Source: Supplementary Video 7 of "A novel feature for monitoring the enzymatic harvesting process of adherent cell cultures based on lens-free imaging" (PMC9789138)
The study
The authors grow human periosteum-derived mesenchymal stem cells from seven donors in 6-well plates, add the enzyme solution TrypLE to release them from the plastic, and film this in an incubator at 37 °C with a lens-free microscope, to measure detachment automatically.

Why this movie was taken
It is a visual check of how the time to stop the enzyme is chosen. Cells are from donor 5, cultured for 7 days, treated with TrypLE diluted 5 times in PBS. No fluorescent label is used. Left: reconstructed phase image (similar to phase contrast). Middle: reconstructed intensity image of the same field, in which bright regions are used to score detached cells. Right: percentage of detached cell regions against harvesting time in minutes (black curve); the green line is the 92.5% threshold. Image titles turn from black to green if the threshold is reached. One image every 20 s for about 20 min; no scale bar is shown.

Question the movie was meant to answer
How do the cells and the detachment measure change over the harvest, and is the threshold reached, and if so when?

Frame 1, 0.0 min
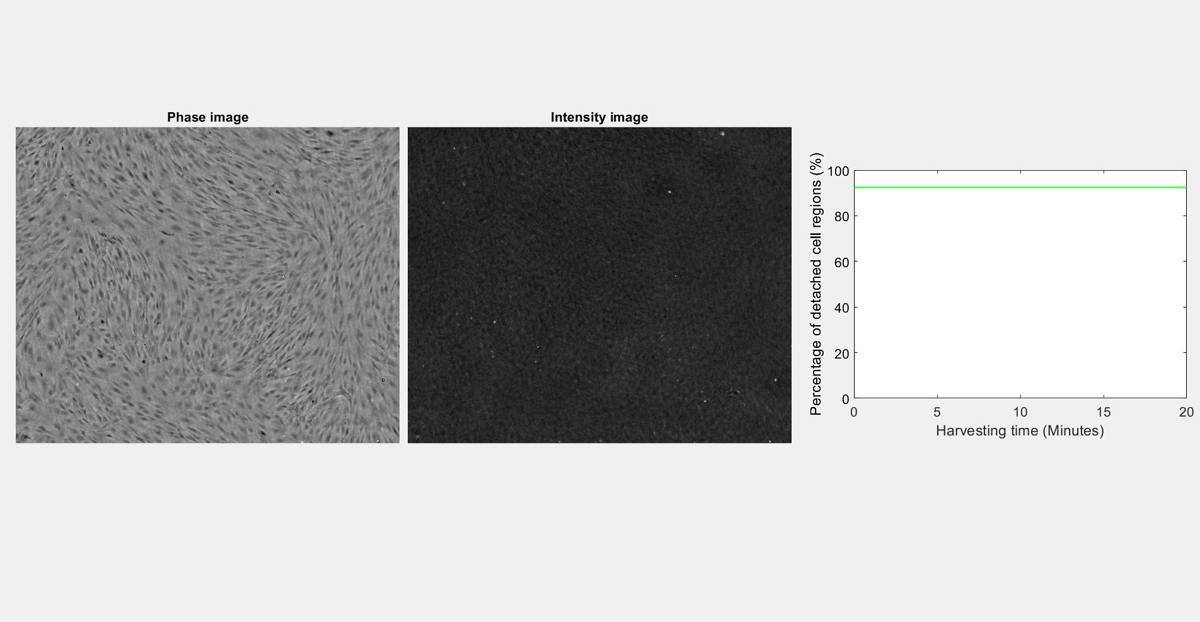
The periosteum-derived mesenchymal stem cells have grown for seven days into a near-confluent sheet and are still firmly spread on the plastic. In the phase image they are elongated spindles packed side by side, aligned within broad swirling domains, as crowded fibroblast-like cells generally are when contact with neighbours guides their orientation. Such cells normally hold on through integrins clustered in focal adhesions, which link the deposited matrix outside to contractile actin bundles inside; that anchorage resists cortical tension and keeps each cell flat.

TrypLE, a recombinant trypsin-like protease, cuts matrix and exposed surface proteins after lysine and arginine. As anchors fail, actomyosin tension should pull the cells back into spheres. The fivefold dilution lowers the protease available, so the experiment probes how fast, and how completely, this sheet lets go.

At present there is little sign of release. Flat cells barely focus or scatter light, so the intensity image is almost uniformly dark; its few bright points are probably rounded, dividing or dead cells, or debris, that were there before the enzyme could act. The detachment curve has not yet visibly started, and the 92.5% threshold lies far above this attached state.

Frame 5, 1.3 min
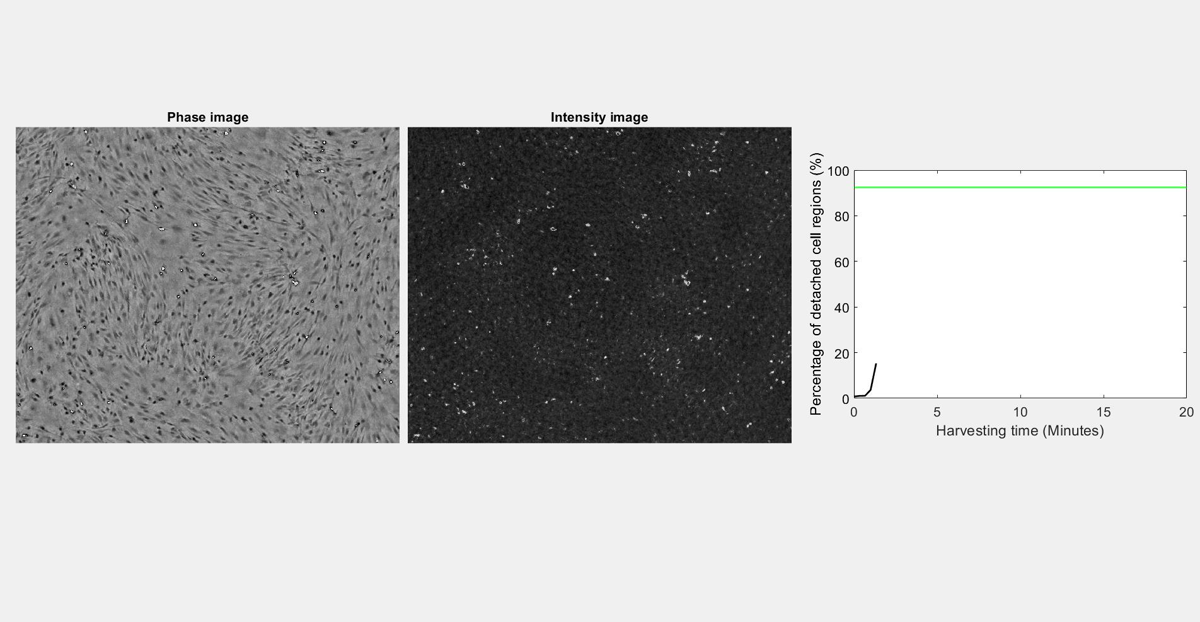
The first cells are losing their grip and rounding up, after a short lag. The detachment score stays near 1% until about 0.7 min, reaches roughly 4% at 1.0 min, then jumps to about 15%. A lag followed by a steep rise fits a force balance: protease removes anchors without much shape change until the remaining adhesions can no longer bear the actomyosin tension, and then the cell retracts within tens of seconds. Chelation of the calcium and magnesium that cadherins and integrins need probably helps, since TrypLE formulations usually contain EDTA.

The responding cells shorten into compact, optically dense bodies in the phase image, and as they thicken they focus light into bright spots in the intensity image. They appear throughout the sheet, with some local clusters, so release is not sweeping in from one side; cells probably differ in adhesion strength. Most neighbours remain spread and aligned, and the rounded cells may still be tethered, because the score reads rounding rather than actual lift-off.

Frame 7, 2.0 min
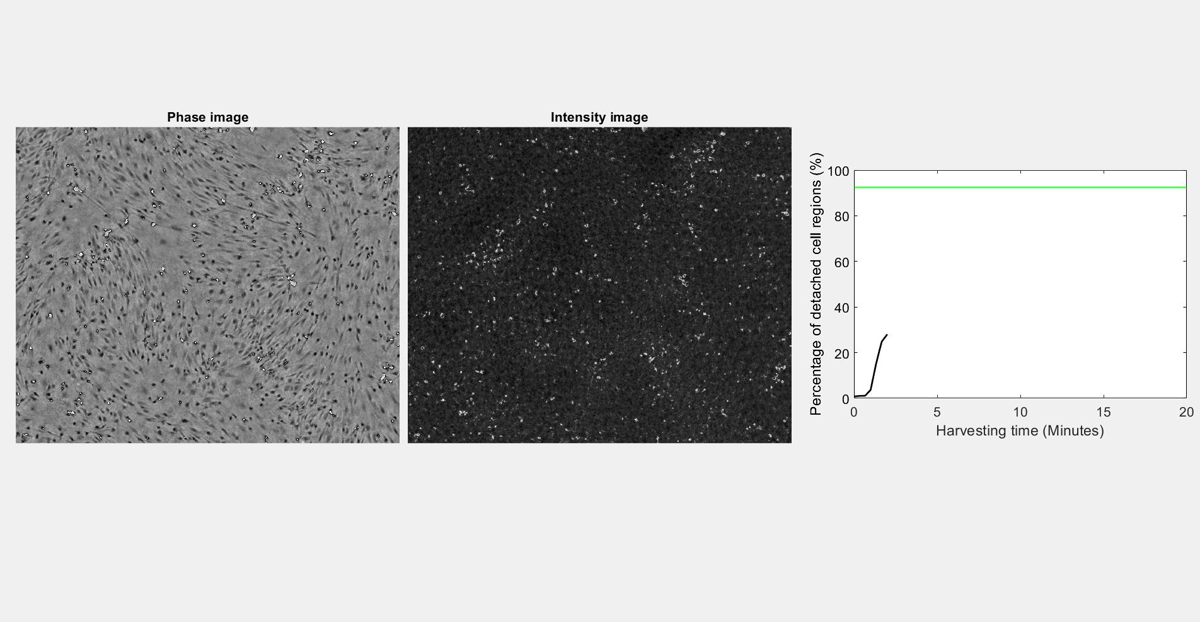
More cells are giving way, but the first rapid burst is slowing: the detachment score climbs from about 15% to 25% by 1.7 min, then only to about 28% at 2.0 min. One possibility is that the most weakly anchored cells have already retracted, leaving neighbours with larger or better-protected adhesions that the dilute protease needs longer to cut. One short interval cannot establish this, and a pause in scoring could look the same.

Release is spreading across the whole sheet, and its early clustering is weakening. Compact, bright-edged cells still gather in groups around places that already held rounded cells, but so many scattered cells now respond that neighbours share the same fate only slightly more often than chance. Shared matrix, density or enzyme access, or a retracting cell exposing its neighbours' edges, therefore probably has only a modest local effect. Between the groups, many cells now have short, dark bodies yet keep the swirling alignment, so they are probably contracting while still tethered. The threshold remains far off.

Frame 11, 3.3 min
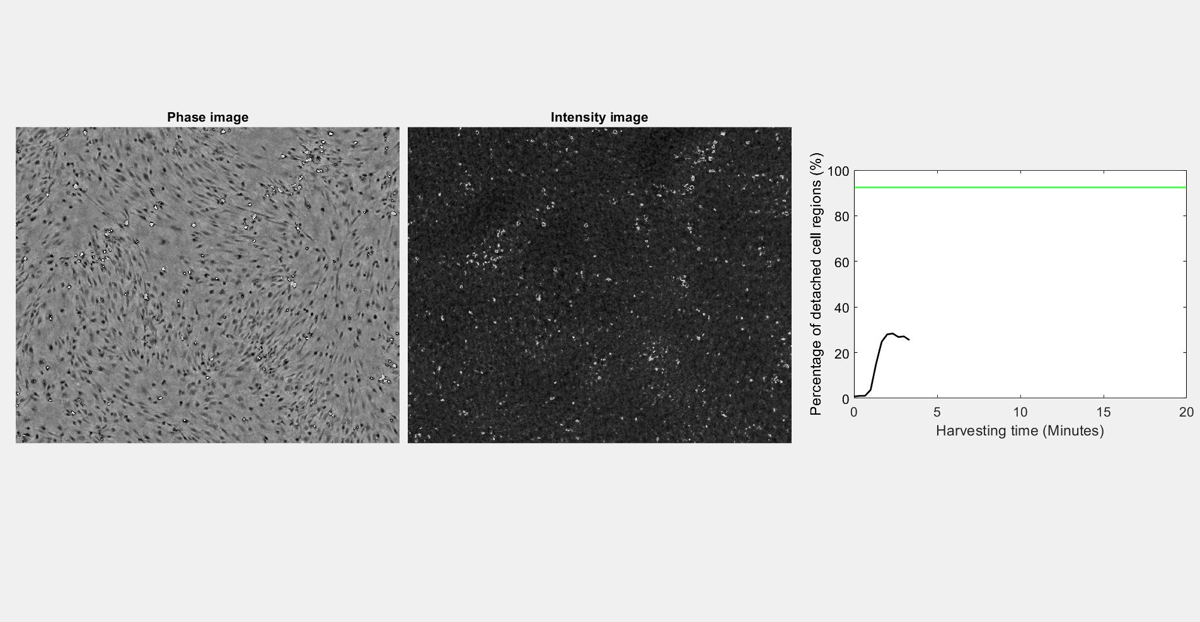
Release has stalled: after the first burst, few further cells are letting go, and some that had begun are slipping back. The detachment score peaks near 28% at about 2.3 min and eases to roughly 26% by 3.3 min, so the slowing noted earlier was the start of a plateau. Rounded cells in the established clusters largely stay in place, consistent with bodies still tethered to matrix or neighbours, and most of the sheet keeps its swirling alignment.

Exhaustion of a weakly attached subset would explain a plateau, but not the small fall. The fall comes from cells that fade where they are: about a quarter of those scored as detached at 2.3 min drop below the scoring level by 3.3 min, outnumbering the new ones, while very few of their sites become empty. The fading cells remain compact dark bodies and do not lengthen back into spindles. Other rounded cells keep their brightness, which argues against a drift in focus or illumination. The faders have probably rounded only partly and then relaxed a little onto adhesions that remain, so part of the early rise may be incomplete, reversible contraction, perhaps provoked by the fluid change or calcium loss.

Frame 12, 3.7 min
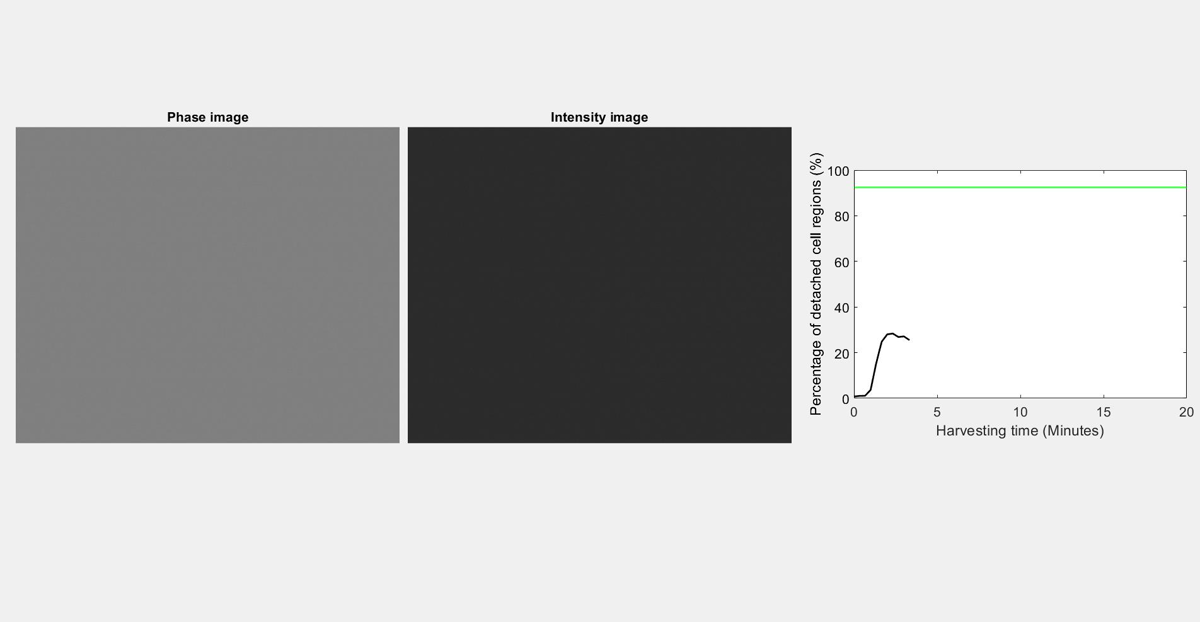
The state of the cells is unknown at this time point, because neither image contains cells and the detachment curve still ends near 26% at 3.3 min. This is almost certainly a missing or failed acquisition rather than a harvested well. A largely spread, aligned sheet would not plausibly vanish within about 20 s, and cells that had let go would round up and scatter light, brightening the intensity image and raising the score. Here even the background texture and the persistent rounded clusters are gone, with no new score.

The protease presumably keeps cutting anchors during the gap, so adhesions may be weakening unseen. The plateau and the possible relaxation of partly contracted cells are therefore neither supported nor weakened. The useful test is whether the same clusters and swirling alignment are present when imaging resumes; a sudden difference could then reflect unseen release or a disturbance of the well.

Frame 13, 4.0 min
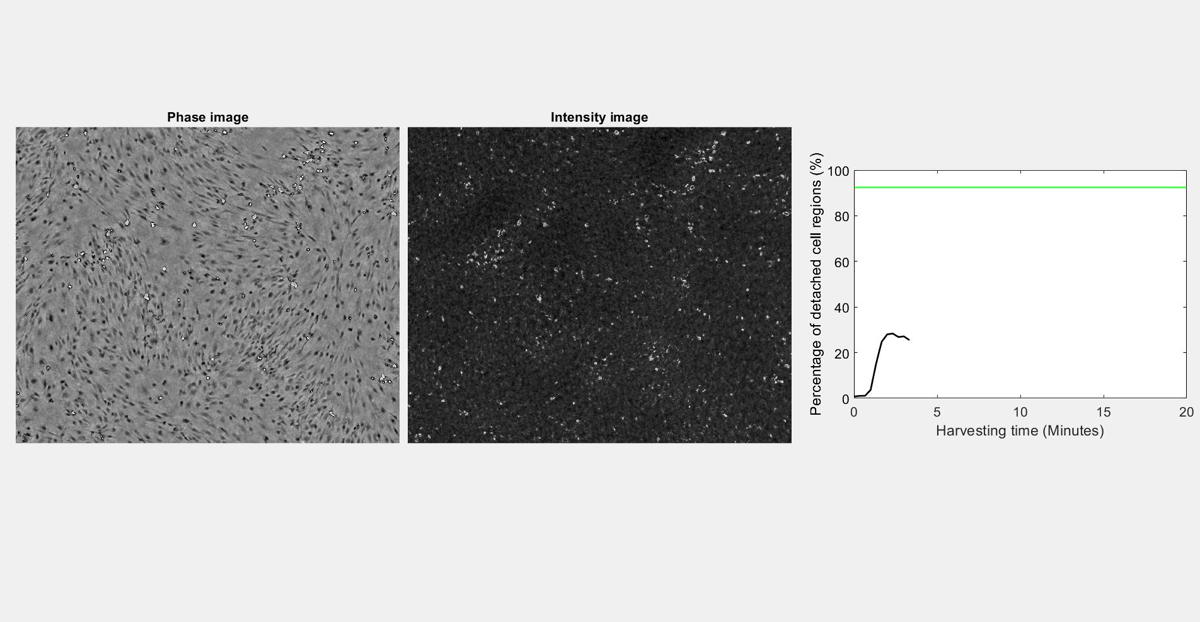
The sheet is still mostly anchored, so the blank at 3.7 min was a failed acquisition and not a harvest. Groups of rounded, bright-edged cells and the swirling alignment are both present again. Cells that had floated free could not have rebuilt that order in 20 s, and a strong disturbance of the well would have scattered the loose groups. That the groups persist suggests many rounded cells remain tethered to residual matrix or to one another.

Between the groups, most cells are short, dark-centred spindles with few strong intensity spots. They have probably drawn in part of their edges while enough adhesions still resist cortical tension, as the dilute protease continues cutting. No wave of release occurred across the gap: bright spots number about 320, against about 330 at 3.3 min, so the plateau continues even though the curve still ends at 3.3 min. The small loss again comes from compact cells fading in place, which keeps partial relaxation of incompletely rounded cells possible; none is seen stretching back into a spindle.

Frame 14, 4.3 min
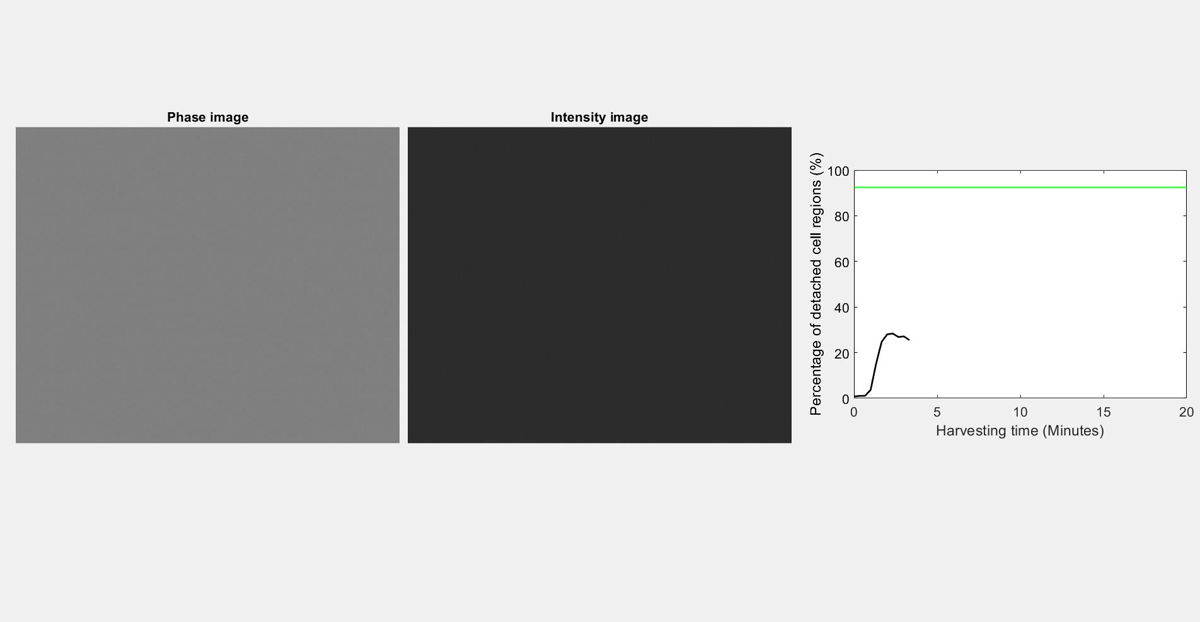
The cells' state is hidden again, with both images blank as at 3.7 min and the score still ending near 26% at 3.3 min. This is almost certainly a second failed acquisition: at 4.0 min most cells were still anchored in aligned domains, and simultaneous release would have produced many bright, rounded bodies, not an empty field.

The protease presumably keeps cutting matrix and surface anchors regardless, so the partly contracted cells may be losing adhesion without being seen. Because the first burst raised the score by about 10 points in 20 s, a new one could begin within this gap; nothing at 4.0 min suggested it was imminent. The missing score is therefore not evidence that release has stopped, and this image cannot say whether the plateau or the fading of incompletely rounded cells continues. Surviving rounded groups and alignment in the next usable image would again argue for tethered cells and slow release.

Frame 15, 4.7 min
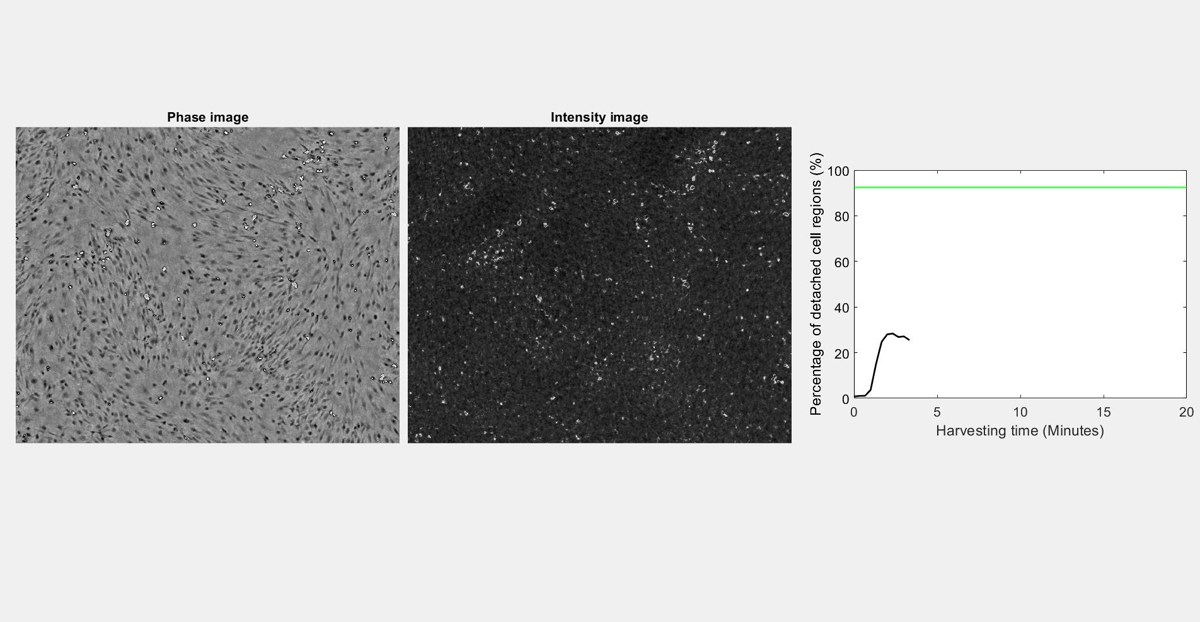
The sheet is still holding on, so the second gap hid no mass release. The same groups of rounded cells are back beside aligned spindle domains, meeting the test set at 4.3 min. For these groups to stay together through more than two minutes of further digestion, many of their cells are probably still tethered by residual matrix, retraction fibres or contacts with each other, although settled loose cells in still fluid could look similar.

Between the groups, most cells remain slim spindles with compact dark centres, and only scattered ones give bright spots or small rings in the intensity image. Rounding has therefore not spread as it did in the first burst, which supports a slow phase in which the dilute protease is still working through the stronger adhesions. The score still stops near 26% at 3.3 min, but bright spots have slipped only from about 330 then to about 310. The cells that have dimmed since the early peak stay where they were, with paler and very slightly wider bodies, while their bright neighbours do not dim. Partial flattening of cells that never finished rounding is now the more likely reason, and departure of rounded cells is not.

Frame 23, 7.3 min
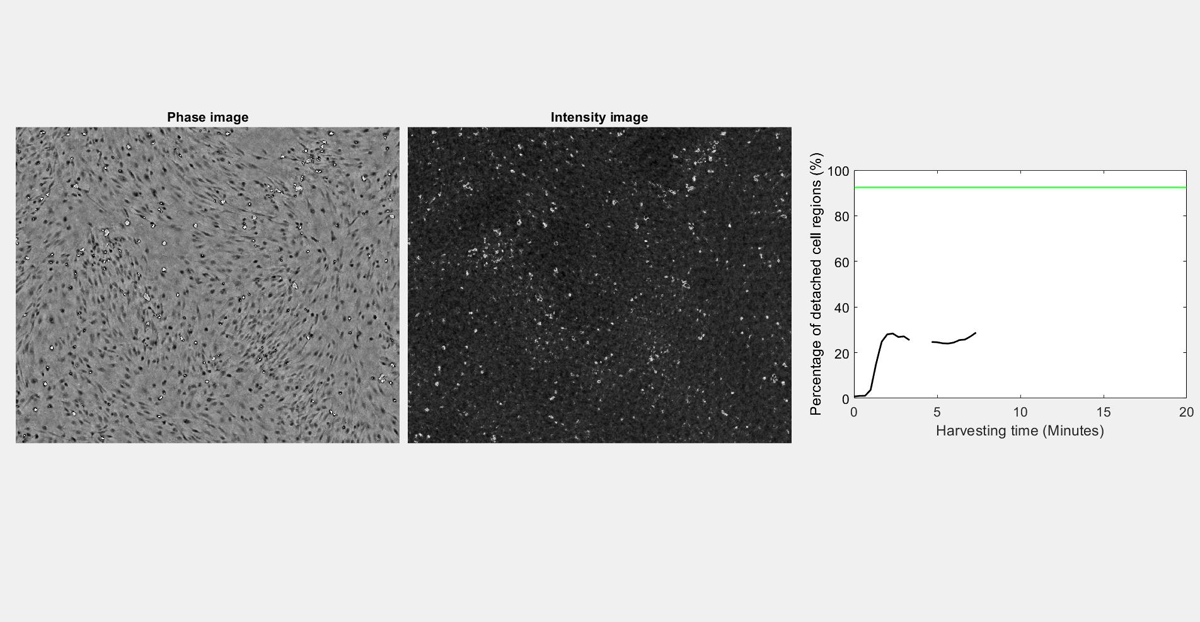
The sheet is coming out of its stall, and cells are slowly beginning to give way again. With scoring restored, the detachment score is about 25% at 4.7 min, bottoms near 24% at 5.7 min, then climbs to about 29% at 7.3 min, just regaining the early peak. This confirms the plateau across the gaps. The rise of about 3 points per minute is roughly a tenth of the first burst's pace.

The new intensity spots are mostly scattered singly among aligned spindles, while the old groups stay in place, so release is not simply spreading outward from them. About three quarters of the newly scored cells were not scored in the first burst, so the upturn is mainly fresh release and not the return of cells that had dimmed. Those dimmed cells mostly remain in place as compact, faint bodies; since persistently rounded cells never dimmed, the earlier dip was probably slight flattening of incompletely rounded cells, not drift in the measure. The swirling order persists and most cells remain attached. The dilute protease is probably bringing better-anchored cells, one by one, to the point where cortical tension wins. Whether the upturn becomes a second burst is open.

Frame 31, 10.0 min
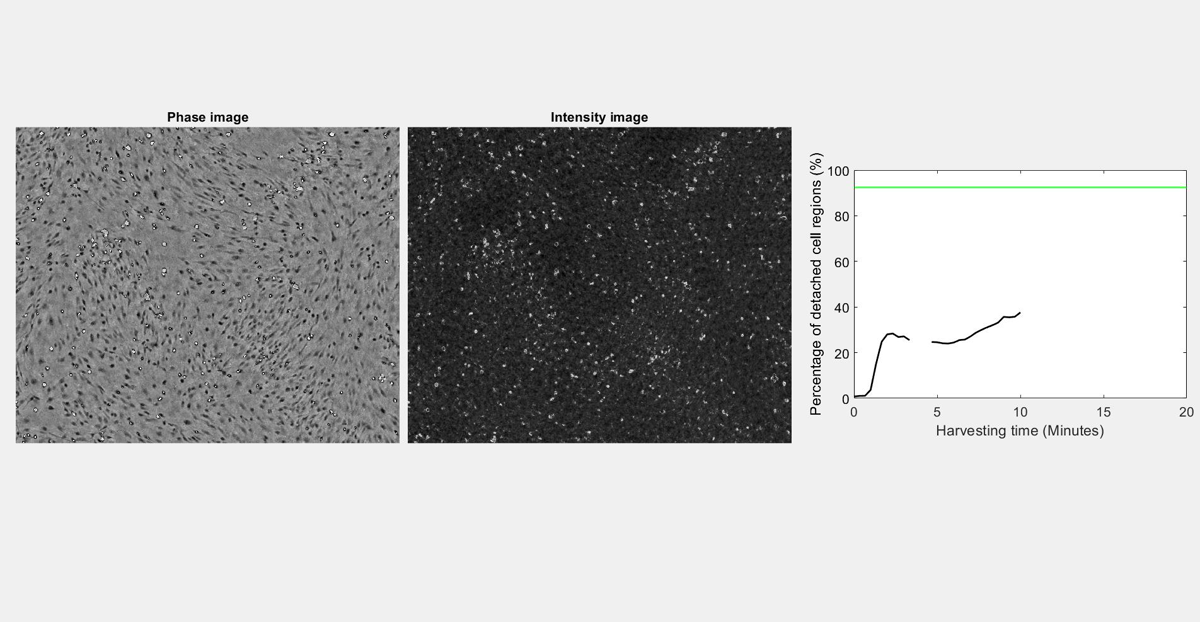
The cells keep giving way a few at a time, so the upturn has become a slow, sustained release and not a second burst. The detachment score climbs from about 29% to 37–38%, still near 3 points per minute. The brief flat stretch between 9.0 and 9.7 min is too small to count as another stall. The score is now well above the early peak, so the measure has moved beyond the population that answered the first burst.

New intensity spots keep appearing singly throughout the sheet, and more phase bodies are compact and bright-edged. Most neighbours remain aligned, dark-centred spindles, and the old groups hold their places. Such scattered, steady rounding fits cells with a broad spread of adhesion strengths, each failing when its own anchors become too few; slow cutting by the dilute protease probably sets the pace. At this rate the score would not reach 92.5% by 20 min, so the harvest depends on whether release accelerates.

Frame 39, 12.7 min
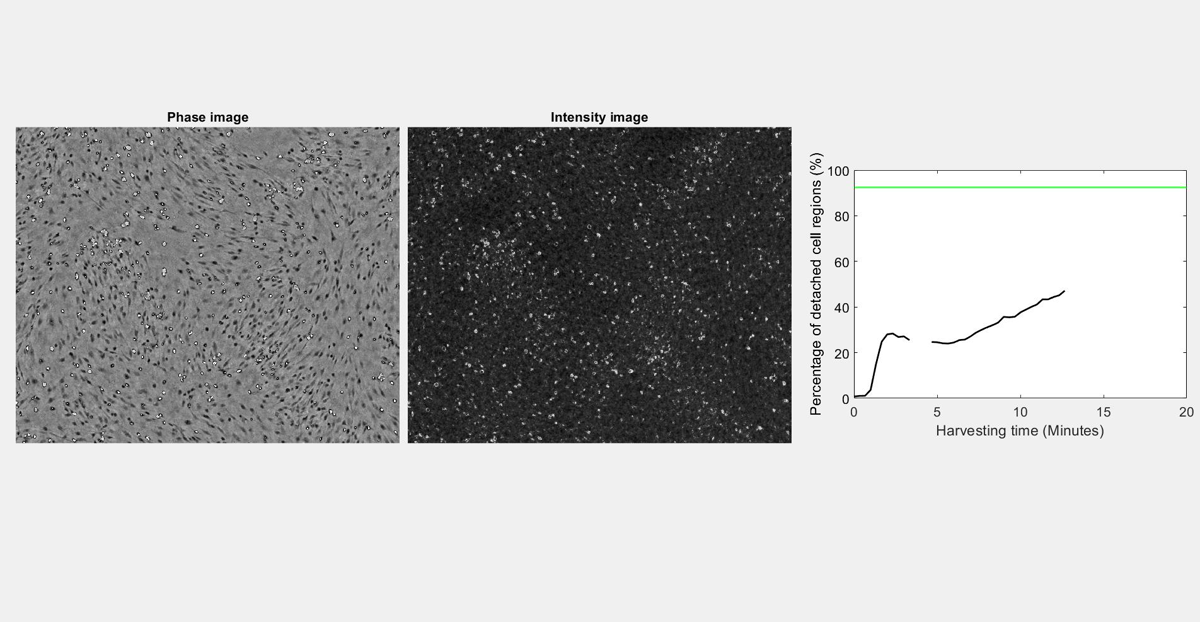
The cells are still letting go one by one, slightly faster on average than before: the detachment score rises from about 38% to 47%, near 3.5 points per minute. The pace is not even. It runs above 4 points per minute until about 11.3 min, then falls to just under 3 after a brief flat step. Because fewer attached cells remain to respond, the faster stretch means that each remaining cell is more likely to fail than a few minutes ago. That fits accumulating damage, with the protease thinning each cell's anchors until tension wins, better than a fixed chance of release, which should slow as the attached pool empties. The score counts regions, so this is only a rough inference, and the easing after 11.3 min may mean that the rise in failure is already ending.

More bodies in the phase image are compact and bright-edged, matched by scattered new intensity spots. The rounded groups stay in place, and many neighbours remain narrow, dark-centred spindles in their swirls, so contraction has outpaced full rounding and little free drifting is evident. At the interval's average pace the score would reach only the low 70s by 20 min, still short of the threshold.

